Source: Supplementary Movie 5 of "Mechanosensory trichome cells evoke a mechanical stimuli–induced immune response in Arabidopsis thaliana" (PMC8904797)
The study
The authors apply artificial raindrops or gentle brushing to leaves of Arabidopsis thaliana and study how the leaves respond, including calcium signals, gene expression and resistance to pathogens. They also ask whether trichomes, the hair-like cells on the leaf surface, have any part in these responses.

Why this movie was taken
It shows a whole leaf of the gl1 (glabrous 1) mutant, which lacks trichomes, and is paired with a separate movie of a wild-type (Col-0) leaf. The plant expresses 35Spro:GCaMP3, a reporter of cytosolic calcium (green, brighter when calcium rises). The adaxial (upper) side of the leaf is gently brushed; the moment of brushing is not stated. Single panel, imaged with a fluorescence stereomicroscope. The printed clock runs from 0.0 to 267.7 s; many frames in the file are duplicates. Scale bar 0.5 mm.

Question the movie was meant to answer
Does cytosolic calcium change in a gl1 leaf after brushing and, if so, when, where and in what pattern?

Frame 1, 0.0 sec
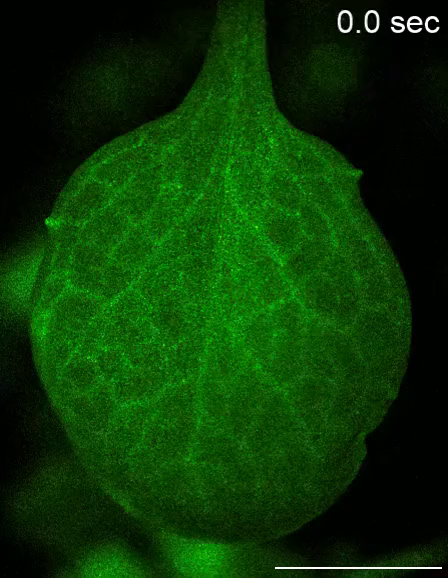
This is a young gl1 leaf seen from its adaxial side, with the petiole leading back to the rosette. Its epidermal pavement cells and stomata cover the photosynthetic mesophyll, and a branching vein network supplies both. GL1 encodes a MYB factor needed to start trichomes, and the blade surface shows none, so any touch response here must come from other cells.

Resting plant cells keep cytosolic calcium near 100 nM by pumping it into the vacuole, ER and apoplast. In other work, bending or pressing cells opens calcium-permeable channels, and the resulting rise activates calcium-binding proteins that alter gene expression and defence. Brushing will test whether the ordinary leaf cells can raise this signal without hairs, and whether it stays where touched or travels, for example along veins.

The leaf appears to be at rest: GCaMP3 is dim across the blade and petiole, with no bright patch or front. The midvein, lateral veins and marginal teeth stand out modestly. This probably reflects small, cytoplasm-rich cells and strong 35S expression there rather than higher calcium, since a single-wavelength reporter cannot separate the two. The slightly brighter patches on one side of the blade could be the same effect, or weak spontaneous activity; later frames should tell.

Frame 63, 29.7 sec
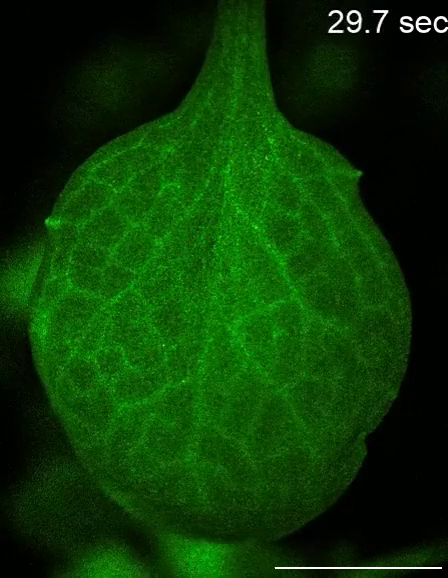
The leaf stays at rest through the first half-minute: cytosolic calcium shows no sustained rise in the blade, veins or petiole, and no wave starts anywhere. The blade and petiole also keep their position, so there is no sign that brushing has begun, and this stretch serves as the baseline for the later response.

The brighter veins, marginal teeth and patches on one side of the blade hold their places and relative strength. Spontaneous calcium transients would be expected to rise and fall over seconds to tens of seconds, so this steadiness favours the earlier reading that the pattern reflects reporter amount and tissue structure, although a steady local difference in calcium cannot be excluded. The minor veins look slightly crisper, but the grain of the image has also changed, so this is not evidence of vascular calcium signalling. Pumps and leaks are probably in balance, holding cytosolic calcium low.

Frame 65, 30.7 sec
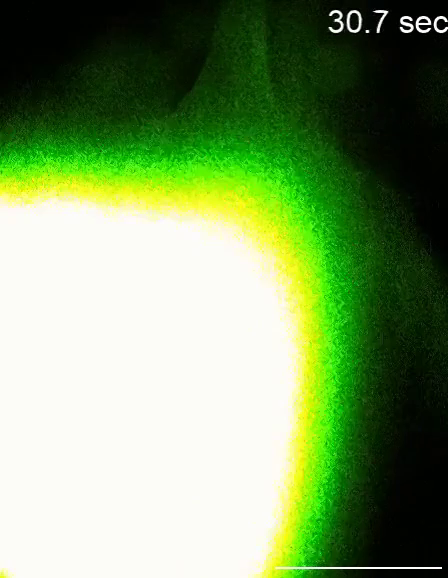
The leaf is now probably receiving its touch stimulus, but its calcium response cannot be read yet. The glare over most of the blade is almost certainly the out-of-focus brush: within half a second it appears already saturated, spills past the leaf margin and hides the veins, unlike a calcium wave, which would stay inside living tissue and follow its anatomy. Contact therefore probably starts at about 30 s, which gives a time zero for any response.

The blade's exposed side shows faintly beyond its resting outline by 30.7 s while the petiole holds its place, so the brush is probably pushing or tilting the blade. Such bending would strain epidermal walls and membranes. In other work, membrane tension directly opens the calcium-permeable channel MCA2 (PMC8526687), so calcium entry could begin within moments. The petiole looks dimmer, probably because the brush alters the lighting, not because calcium falls. The uncovered tissue shows no distinct GCaMP3 rise.

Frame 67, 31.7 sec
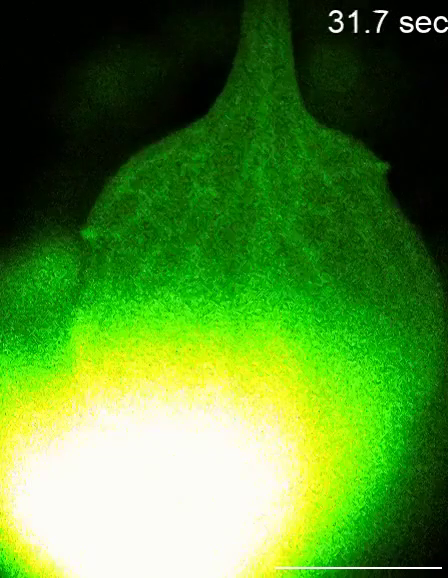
The leaf is being brushed in repeated passes, and a first local calcium rise has probably already begun about a second after first contact. When the brush lifts at 31.2 s the whole blade is out of focus and mostly even, which confirms that the earlier glare was the brush: a saturating calcium signal would not vanish from the whole blade in half a second. A small GCaMP3 patch nevertheless shows over the midvein region near the tip, about a third brighter than the tissue beside it, where the resting leaf had none. A stretch-activated channel could admit calcium this fast, although blur prevents judging the patch's true strength or edges. By 31.7 s glare again covers the distal half, so the patch cannot be followed.

Brushing has also pushed the leaf, petiole included, sideways by about 85 µm, so its cells are being bent as well as stroked. As the base, veins and marginal teeth come back toward focus they show no spreading front toward the petiole, though blur could hide weaker local responses.

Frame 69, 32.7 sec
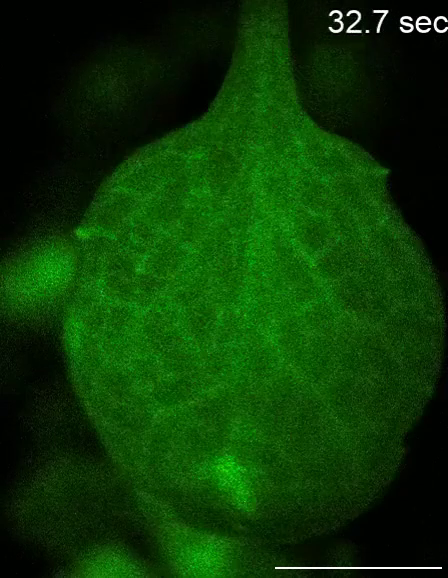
The leaf is in the first seconds of its calcium response, about two and a half seconds after first contact. The GCaMP3 patch over the midvein near the tip is now sharper and stands out strongly, reaching nearly twice the signal of the blade beside it. It occupies the same tissue as the blurred patch seen before the last brush pass, so it has outlasted that pass and is not the brush. The resting leaf, in good focus, had no such patch there. Its sharp, local form fits calcium entering a group of strongly strained cells, probably through stretch-sensitive channels; clearer focus may account for part of the apparent gain in strength.

A small stretch of the lateral margin is also brighter, which could be a second contact site or an effect of the leaf's new tilt. Elsewhere the veins and lamina are only modestly bright and still slightly blurred, with no front travelling toward the petiole. Leaf tissue without trichomes on its blade can therefore start this signal.

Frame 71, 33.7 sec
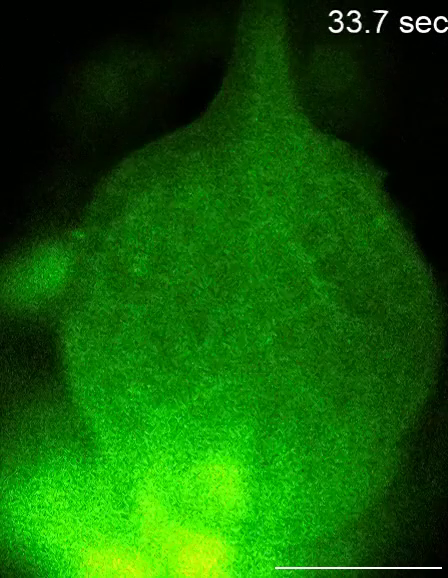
The leaf is still being brushed, with another pass hiding most of the blade at 33.2 s, so its cells are taking repeated strain about three seconds after first contact. The distal signal cannot yet be read as a spreading calcium wave: by 33.7 s the brightness crosses the leaf margin into empty space, which marks it mainly as glare from the departing brush.

Within that glare, a brighter spot remains near the tip, about where the compact GCaMP3 patch lay a second ago. This modestly favours a real, persisting calcium rise in strained cells, but added glare prevents judging whether it has grown. The lateral margin's brighter stretch no longer stands out, so it may have been brief or is now blurred.

The proximal blade and petiole stay dim, with softened veins and teeth that suggest the blade has been pushed out of focus. No front is moving toward the petiole. Any early response is therefore probably local, near the contact site.

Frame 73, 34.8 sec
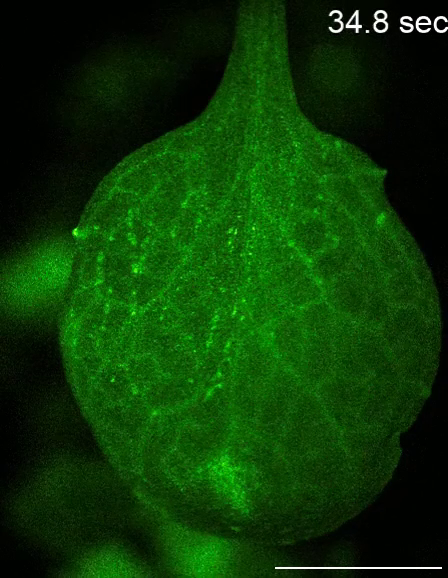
The leaf is now clearly responding to touch at many separate sites, about four seconds after first contact. With the brush gone and the tissue back in focus, the compact GCaMP3 patch near the tip is still there, inside the leaf outline and with no glare over it. It is roughly 150–200 µm across, so it probably includes tens of cells, and it barely changes over half a second, with no front leaving it.

Scattered bright points also stand out along the midvein and across one half of the blade. They are about a third to a half brighter than the same places at rest, when the leaf was equally well focused, while the tissue between them is no brighter; refocusing or the resting pattern cannot explain that. At roughly 15–20 µm across, they fit single small cells or guard-cell pairs. Many lie in short rows running along the tip-to-base axis rather than around the loops of the vein network, so they probably mark cells struck along bristle tracks, each admitting its own calcium. Veins and petiole show no travelling wave.

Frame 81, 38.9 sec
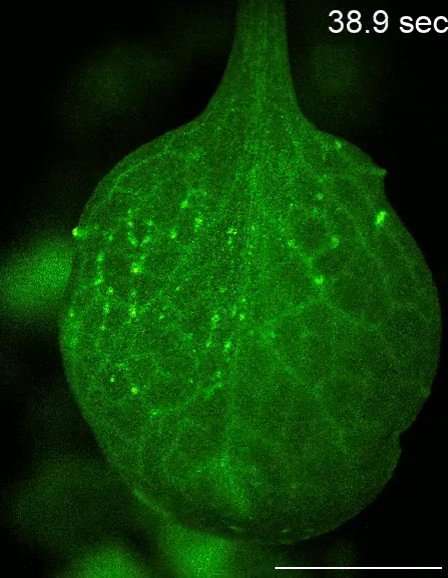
The leaf's early calcium response is now splitting in two: the group near the tip is recovering while scattered single cells or small clusters are still rising. The tip patch holds for a second or two after the previous view, then loses roughly half its rise by 38.9 s. It shrinks where it lies and sends out no ring, so calcium is probably being cleared by pumps and exchangers faster than it enters, with little relay to neighbours.

Over the same seconds, GCaMP3 brightens further in discrete spots beside the margin near a tooth, along a lateral vein and across one half of the blade, while some fine points along the midvein already dim. With the leaf still and in focus, these opposite changes cannot come from lighting or focus. Individual cells probably differ in strain or in delayed calcium release. Most spots keep their size, but the cluster beside the marginal tooth widens from about 20 to nearly 30 µm, so calcium there may be reaching adjoining cells. Veins and petiole carry no travelling front.

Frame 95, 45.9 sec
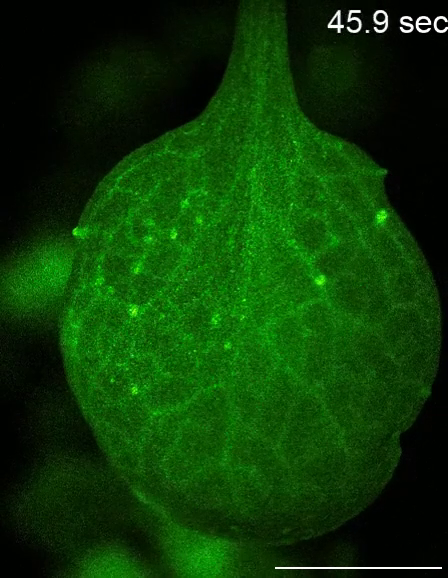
Most touched cells are now bringing their calcium back down, about 8 to 15 seconds after first contact. The tip group fades in place until it nearly merges with the surrounding blade by about 44 s. Many fine points in rows across one half of the blade and beside the midvein dim over the same seconds, which shows how brief most of these single-cell rises are. Calcium-ATPases and calcium/proton exchangers are probably returning the ion to the vacuole, ER and apoplast.

A few cells or small clusters recover more slowly: GCaMP3 stays high beside the marginal tooth and along the lateral vein, and one spot in the more active half strengthens. They may have been strained harder or slightly damaged, or may be releasing stored calcium. The cluster beside the tooth also spreads a little, to about 35 µm across, so it has probably drawn in its immediate neighbours; the other spots hardly widen. This falls far short of a wave: no spot sends a ring across the blade, and no front travels along the veins or petiole, so the response remains local and mosaic.

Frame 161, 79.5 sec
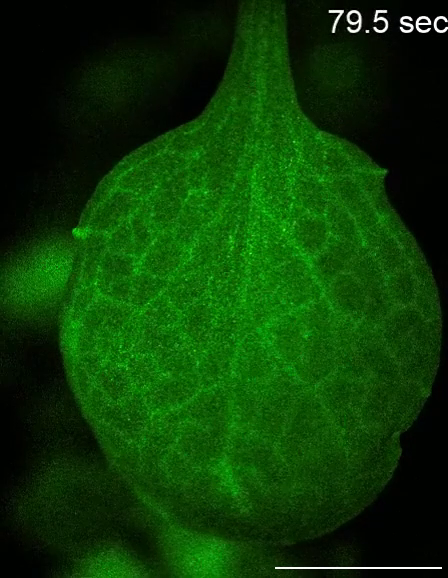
The leaf has nearly finished its first, spotted calcium response and is now starting a second, slower one near the tip. The lingering spots on the lateral vein and beside the marginal tooth fade in place until about 65–70 s, and the one beside the tooth broadens into a dim disc, roughly 40 µm across, as it goes. This weakens the idea that most of these cells were lastingly damaged; their pumps and exchangers probably just needed longer. One spot on a minor vein in the more active half is different: it falls to about a third above its resting level by about 57 s, then begins to climb again.

From about 66 s, GCaMP3 rises again near the tip, within the region of the first patch, and strengthens through 79.5 s into a streak about 110–150 µm long. The leaf is still and no brush is visible, so this is a delayed response, starting about 36 s after first contact. Its shape follows the vein, suggesting vascular or adjoining cells. A relayed chemical or pressure signal, or delayed store release, could drive it. Much fainter rises are also starting beside the proximal midvein, at separate places rather than as a front moving from the tip.

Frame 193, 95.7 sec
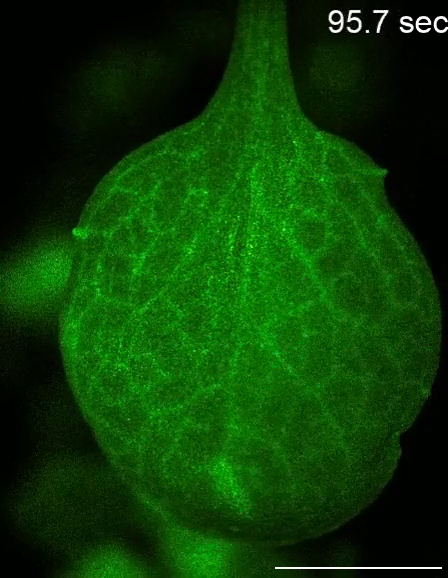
The second calcium response is still growing about 50 to 65 seconds after first contact, and it is no longer confined to the tip. Around the distal midvein GCaMP3 strengthens and then begins to level off from about 90 s, suggesting that entry or store release is coming into balance with removal. That streak is now about 150 µm long and 70 µm wide, so bundle-sheath, mesophyll or epidermal cells beside the vein probably take part, although scattered light could add width. A second small patch has appeared slightly closer to the leaf base, with a gap between them.

At the same time, weaker streaks rise beside the proximal midvein, across the half of the blade that had most early points, and inside the proximal part of the opposite margin. They gain roughly 10–20% locally, well beyond the resting leaf's variation. They run along the tip-to-base axis like the early rows of points and do not trace the vein network, so cells on or beside the bristle tracks are probably responding a second time. All brighten in place over the same tens of seconds. No front climbs the midvein or enters the petiole, which favours delayed local release or entry in touched tissue over a vein-borne signal.

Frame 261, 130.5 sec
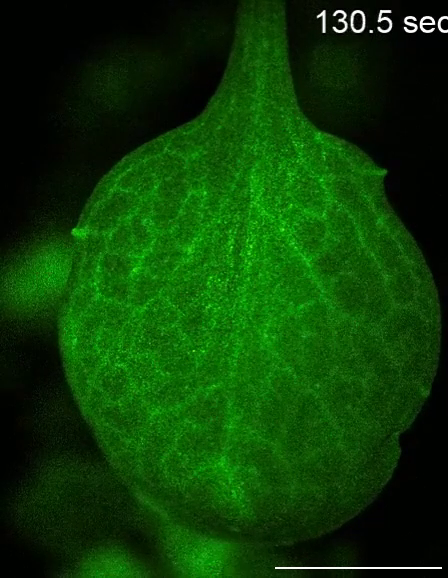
The late calcium response reaches its height and starts to decline, about 65 to 100 seconds after first contact. Around the distal midvein GCaMP3 peaks at about 100–105 s and then weakens slowly, while the compact streak turns into a dimmer, broader patch, still well above its surroundings at 130.5 s. The patch grows slightly to either side of the vein as its core fades, so a few neighbouring cells have probably joined. Removal by pumps and exchangers probably now exceeds entry or store release. This recovery is much slower than that of the first tip response, which suggests continuing calcium supply rather than one brief channel opening.

The streaks beside the proximal midvein and inside the opposite proximal margin keep rising until about 110–115 s, then hold or fall a little. They end roughly 14–16% above their level before the late response, about twice the gain of the blade between them, so this is a sustained rise and not flicker. They peak a little after the tip, but each brightens in place, and no front crosses the tissue between them or enters the petiole. The late response is therefore patchy, at several touched sites, rather than a single focus.

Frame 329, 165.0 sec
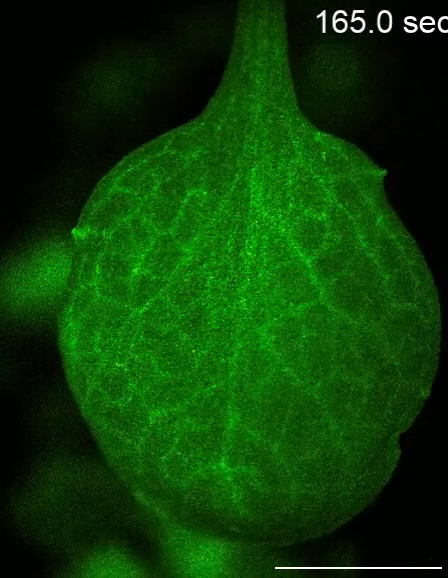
The leaf is slowly recovering from its late calcium response, about 100 to 135 seconds after first contact, but not evenly. Around the distal midvein GCaMP3 fades first from the flanking tissue, and the patch thins to a narrow fork along the vein, with a small brighter point where side veins join it. The neighbouring cells have therefore largely restored their calcium, while cells at the vein have not: the fork still averages about 30% above its level before the late rise, and its contrast with the tissue beside it is roughly doubled, although other distal veins look the same as before. Vascular or bundle-sheath cells there probably keep admitting or releasing calcium.

The streaks beside the proximal midvein and inside the opposite proximal margin fall only slightly, so those cells also recover slowly. The spot on a minor vein in the more active half keeps climbing, against little change beside it. No front enters the petiole.

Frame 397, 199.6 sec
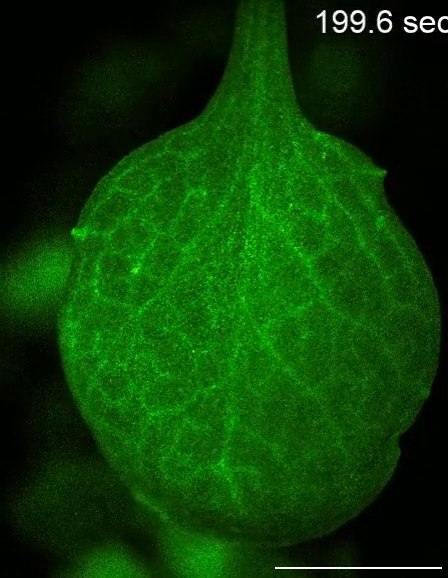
Two small vascular sites keep their calcium raised about 135 to 170 seconds after first contact, while most of the blade is quiet. The fork at the distal vein junction no longer weakens: its GCaMP3 signal stays about 30% above the level before the late response. Since nearby distal veins have not changed in the same way, this is probably a low, sustained calcium rise with supply and removal in balance, not simply reporter-rich tissue; slightly sharper focus may add to it.

In the half that had most early points, the spot on a minor vein inward from the marginal tooth continues its slow climb to about twice its resting signal. It is about 25 µm across and becomes more compact, as if one or a few cells carry most of it. The same site responded within seconds of brushing and never fully recovered, so this is a second rise in touched cells rather than a new, unrelated event, and brushing is the likely cause. Slow store release or a damaged cell could sustain it. No ring of neighbours joins in, and no front enters the midvein or petiole.

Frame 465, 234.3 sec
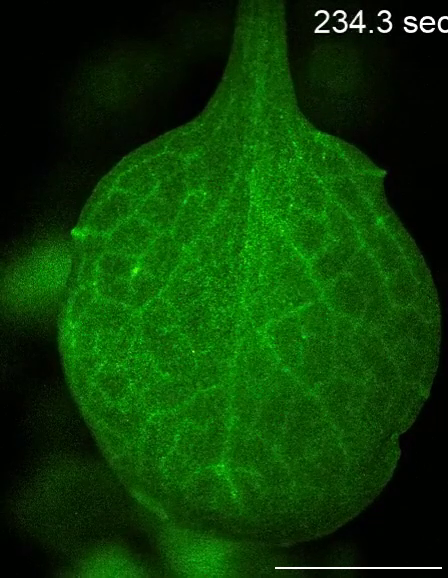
The leaf stays mostly quiet about 170 to 205 seconds after first contact, with raised calcium held at a few small sites. The spot on the minor vein in the more active half stops climbing and stays at about twice its resting GCaMP3 signal. A plateau after more than two minutes of slow increase suggests that continuing entry or store release is now matched by removal. It looks slightly elongated along the vein, perhaps following one long vascular or bundle-sheath cell, and it recruits no neighbours.

The forked distal junction also stays raised and stands out more narrowly against tissue that dims slightly, which places the lasting signal in or next to the vein. From about 212 s a third site starts to brighten: the cells beside the opposite marginal tooth, which formed the widening cluster in the first response, gain slightly on their surroundings. Cells that responded strongly to touch thus seem prone to a late second rise. The proximal streaks have mostly faded back toward the blade around them. No front crosses the blade or enters the petiole.

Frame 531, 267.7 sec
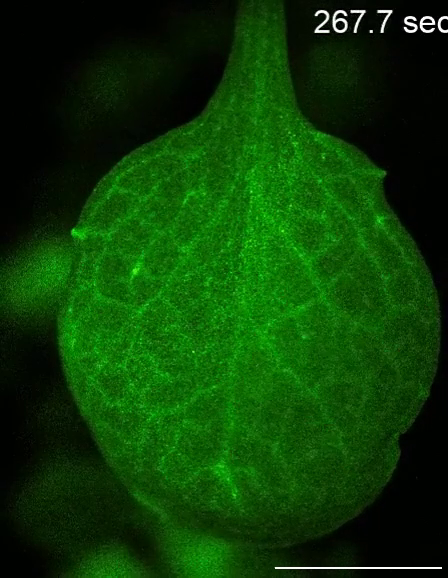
The leaf ends the recording with most of its blade quiet but three small sites still raised, about 205 to 237 seconds after first contact. The spot on the minor vein in the more active half holds its plateau at about twice resting GCaMP3 signal, and the forked distal vein junction stays bright and gains a little contrast. The cells beside the opposite marginal tooth go on brightening, now about a fifth above their level at 200 s while the tissue beside them hardly changes. All three sites responded soon after brushing, so these are probably slow after-effects in touched cells, although one leaf cannot exclude spontaneous activity.

Overall, this gl1 leaf raised calcium after brushing without trichomes on its blade: first near the tip and in scattered cells within seconds, then slowly around the distal midvein and in weaker streaks along the blade, with lasting signal at a few sites. One cluster widened by only about a cell's width, and no front reached the petiole, although the brush could have hidden a very brief early rise. Whether trichomes normally enlarge or spread the signal needs the wild-type comparison.

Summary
This young gl1 leaf keeps cytosolic calcium low by pumping it into the vacuole, ER and apoplast. In other work, membrane tension opens the calcium-permeable channel MCA2 (PMC8526687). The leaf was at rest until about 30 s, when repeated brush passes pushed it aside and probably strained its cells. By 31.2 s a compact group near the tip had a raised GCaMP3 signal, and it was still bright when the brush had cleared at 34.3–34.8 s. By then scattered single cells or small clusters were also bright, many in rows along the tip-to-base axis. The tip group faded by about 44 s and most other spots by about 65–70 s. One cluster beside a marginal tooth widened from about 20 to 40 µm.

From about 66 s, cells around the distal midvein raised calcium again, peaking at about 100–105 s. Weaker parallel streaks rose along the blade and beside the proximal midvein until about 115 s. Recovery was slow and incomplete: a fork at the distal vein junction and a minor-vein spot stayed raised to the end, and the cells beside the marginal tooth brightened again from about 212 s. Pumps and exchangers probably drove the recoveries.

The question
Cytosolic calcium does change in this gl1 leaf after brushing: within about 1–4 s near the tip (31.2 to 34.8 s), in scattered spots until about 70 s (34.8 to 45.9 s), and around the distal midvein and in weaker streaks from about 66 s (79.5 to 130.5 s). The pattern is local and mosaic. Sites brighten in place, with at most about a cell's width of spread and no visible front reaching the petiole. In the paired wild-type movie, discs and rings spread around many sites and mean blade signal rises by about half, against about a tenth here. That fits a role for trichomes in enlarging and spreading the signal, as does a weaker touch signal in gl1 in independent work (PMC10511701), but the two movies show one leaf each, brushed by hand. Brush glare hides parts of the first seconds, and without an unbrushed control spontaneous late activity cannot be excluded.

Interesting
The leaf responds twice, quickly and then slowly, at the tip and probably along the brushed tracks. Channel entry followed by store release or wound-like signalling could explain this. I am confident of the two phases, but not of the cause. Apply lanthanum or calcium chelators, and test glutamate-receptor-like mutants.

The distal fork ends about 30% brighter than before the late response, while neighbouring distal veins keep their contrast. This points to lasting calcium elevation in or beside the vein, although sharper focus could contribute. Confidence is fairly high; a ratiometric sensor and longer recording would test it.

The minor-vein spot and the cells beside the marginal tooth both responded within seconds and then rose again late. The same touched cells seem to reactivate, which strengthens the link to brushing. Confidence is moderate. Confocal imaging with vascular, guard-cell and damage markers, alongside unbrushed leaves, would identify the cells and their spontaneous activity.

